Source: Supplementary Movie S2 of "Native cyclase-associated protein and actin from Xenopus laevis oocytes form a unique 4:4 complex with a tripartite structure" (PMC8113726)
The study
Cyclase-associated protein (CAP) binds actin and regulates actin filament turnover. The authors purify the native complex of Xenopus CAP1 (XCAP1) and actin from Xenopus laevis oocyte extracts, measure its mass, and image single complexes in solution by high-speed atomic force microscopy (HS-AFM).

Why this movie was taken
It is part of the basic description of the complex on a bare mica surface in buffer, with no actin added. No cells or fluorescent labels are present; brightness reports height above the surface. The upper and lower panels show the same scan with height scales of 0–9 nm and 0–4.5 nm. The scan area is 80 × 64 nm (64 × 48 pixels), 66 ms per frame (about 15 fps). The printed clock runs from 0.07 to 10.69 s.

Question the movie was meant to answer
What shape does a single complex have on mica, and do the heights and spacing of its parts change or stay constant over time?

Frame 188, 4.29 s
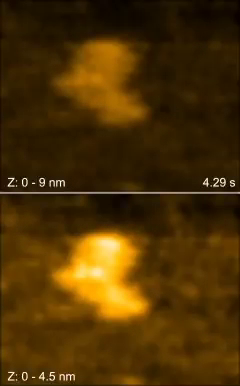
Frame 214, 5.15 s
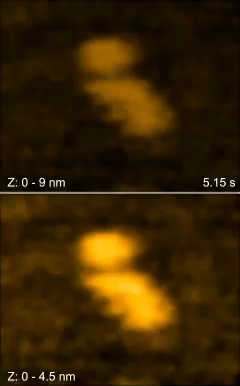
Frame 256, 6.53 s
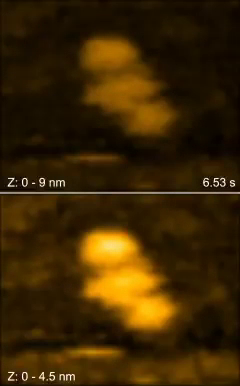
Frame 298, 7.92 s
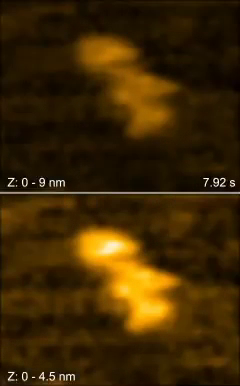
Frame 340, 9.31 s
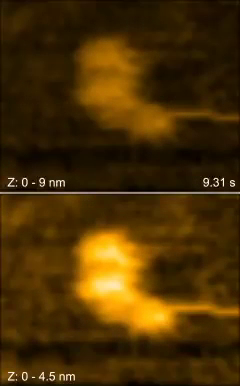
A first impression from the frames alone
Full crossings of the centre stop when the complex lengthens, and neither change reverses. Seen: about twenty full crossings of the long axis up to 4.29 s and none afterwards. The outer peaks go from about 15-20 nm apart to 21-23 nm from 4.55 s and 27-30 nm late in the movie. The centre keeps moving but stays near the axis or on one side. Inference: the tethers may hold slack that is used up when an end unit slips, so one change in end spacing turns a two-sided switch into a one-sided wobble. If real, CAP's linkers would trade reach against swing, which matters for a protein that must bridge a filament end and an actin monomer. This is one event in one complex, so the coupling could be coincidence or caused by the mica.

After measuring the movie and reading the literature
Centre stops swinging widely; tight tethers not shown
In one CAP1 complex filmed on mica, the middle blob stopped swinging widely from side to side at about the time the two end blobs moved apart, but the swing shrank before the lengthening was complete and the one other complex measured swung widely while longer, so length or tight tethers cannot be named as the cause.

CAP1 and actin form a particle seen by HS-AFM as three blobs: two arms and a middle domain (MGD), probably joined by flexible linkers. The first reader saw the MGD flip across the long axis about twenty times, then stop when the arms moved apart, and proposed that linker slack had run out.

Limits first. This is one event in one complex, so cause cannot be tested here; many low-state complexes, several surfaces and altered linkers would be needed. Of the other movies only one complex, on APTES-mica (S3), could be tracked, and it speaks against the claim.

Seen: I fitted three lobes to 162 scans (synthetic error about 0.5 nm or less). Arm spacing rises from 12-14 nm to 21 nm after 5 s and 24.5 nm by the end, without return. Mean off-axis distance of the MGD falls from 5.8-7.3 to 2.9-1.8 nm. Of 24 crossings at ±3 nm, 22 occur by 4.30 s, 2 by 4.82 s and none after 5 s. The reader's cut-off at 4.29 s is too early, and small crossings (±2 nm) recur at 9.0-9.6 s.

Taut linkers are not supported. Arm-MGD distances keep growing late in the movie and reach 19-20 nm in S3. That complex, at 27-28 nm, swings from about -3 to +7 nm (frames 78-84) and back, which meets the reader's own refutation test, though on another surface.

I first favoured packing: close arms exclude the MGD from the axis (3% of early scans near it, 54% late), and a hand-set model follows the trend. Further tests weakened this. Swing fell before spacing (4.4 against 5.1 s) and was already lower at matched spacing (6.7 to 3.9 nm, n=18 and 8). Inside the early phase spacing does not predict swing. In S3 swing rises with spacing (rho 0.45, n=94), opposite to the model. The model also depends on its parameters.

Progressive adsorption now fits best, at under even odds: arms slow at about 3.4 s, swing falls at 4.4 s, spacing rises at 5.1 s. It is inferred, and has counter-evidence: mobility does not predict swing within phases, and strongly adsorbing APTES still allows wide swing. Coincidence remains possible.

The authors plot the lengthening in Fig. 3G without discussing the step, and attribute low-state stability to adsorption. Figs 2-6 and the supplement show no analysis of side-to-side position, and I found no paper reporting it.

Conclusion: a real change in one molecule, half already plotted, cause unresolved. It gives no evidence for a reach-versus-swing trade in CAP's linkers.

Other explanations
(a) Packing: close arms leave no room for the centre, which must lie on one side or the other; separated arms admit it (about 25% as main cause). For: centre sits 9-10 nm from both arms early and within 2.5 nm of the axis in only 3% of scans; mean swing by spacing bin is 7.0 nm at 12-14, 4.9 at 16-19, 2.5 at 19-22. A hand-set contact-plus-spring model follows the trend. Against: the fit depends on parameters (contact 7 or 10 nm fits worse); no spacing effect inside the early phase; swing falls before spacing at matched spacing; the shortest bin (8-12 nm, n=15) has 5.7 nm, not the largest; in S3, where there is room, swing is 5.0 nm at 27 nm or more (n=36) and rises with spacing (rho 0.45), whereas the model predicts about 1.5 nm.
(b) Taut linkers, first reader's view (about 10%). For: late spacing is 0.95-0.98 of the summed arm-centre distances; late rho -0.24. Against: arm-centre distances keep growing (95th centile 15 nm late; 19-20 nm in S3), late axial and sideways scatter are equal (1.7, 1.9 nm), and S3 crosses widely at 27-28 nm. Caveat: S3 is another molecule and surface, perhaps with other linker exposure.
(c) Coincidence of unrelated changes in one event (about 15%). Cannot be excluded with n=1.
(d) Tip or tracking artefact (about 5%). Frames 324 and 360 are disturbed; lengthening has a slow-scan component. Against: change lasts over 80 scans, matches the authors' plot, and synthetic bias is small.

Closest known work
Nearest: PMC8113726 (opened, the source). Same molecule; reports three parts, flexible linkers, adsorption, and plots the lengthening. Left as new: only the off-axis position of the centre, its loss of wide swing, and the order of changes, in one molecule.
PMC12363965 (opened by keyword): later XCAP1 HS-AFM; passages read concern filament binding and six arm-brightness states, no swing of the centre.
PMC9776203 (opened by keyword): HS-AFM review of globules on flexible disordered linkers; the mica surface may affect them. Same kind of physics, two-body.
PMC5627353 (opened by keyword): two-domain flip-flop on a flexible linker in cellobiose dehydrogenase, triggered by substrate rather than linked to spacing.
PMC13703239, PMC10692737: seen in search only.

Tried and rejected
First fit script gave no output, presumed timeout. First S3 tracking lost a detached arm; redone with pieces joined, 94 of 107 detected image changes kept; some S3 scans may be missed. S3 frame 204 (extra bright object) and main frame 360 (+7 nm late, extra lobe) were not counted as crossings. Taut linkers as the cause: not supported. My own first preference, packing, was lowered from 60% to 25% after matched-spacing, S3-trend and parameter tests. Searches found no matching report.

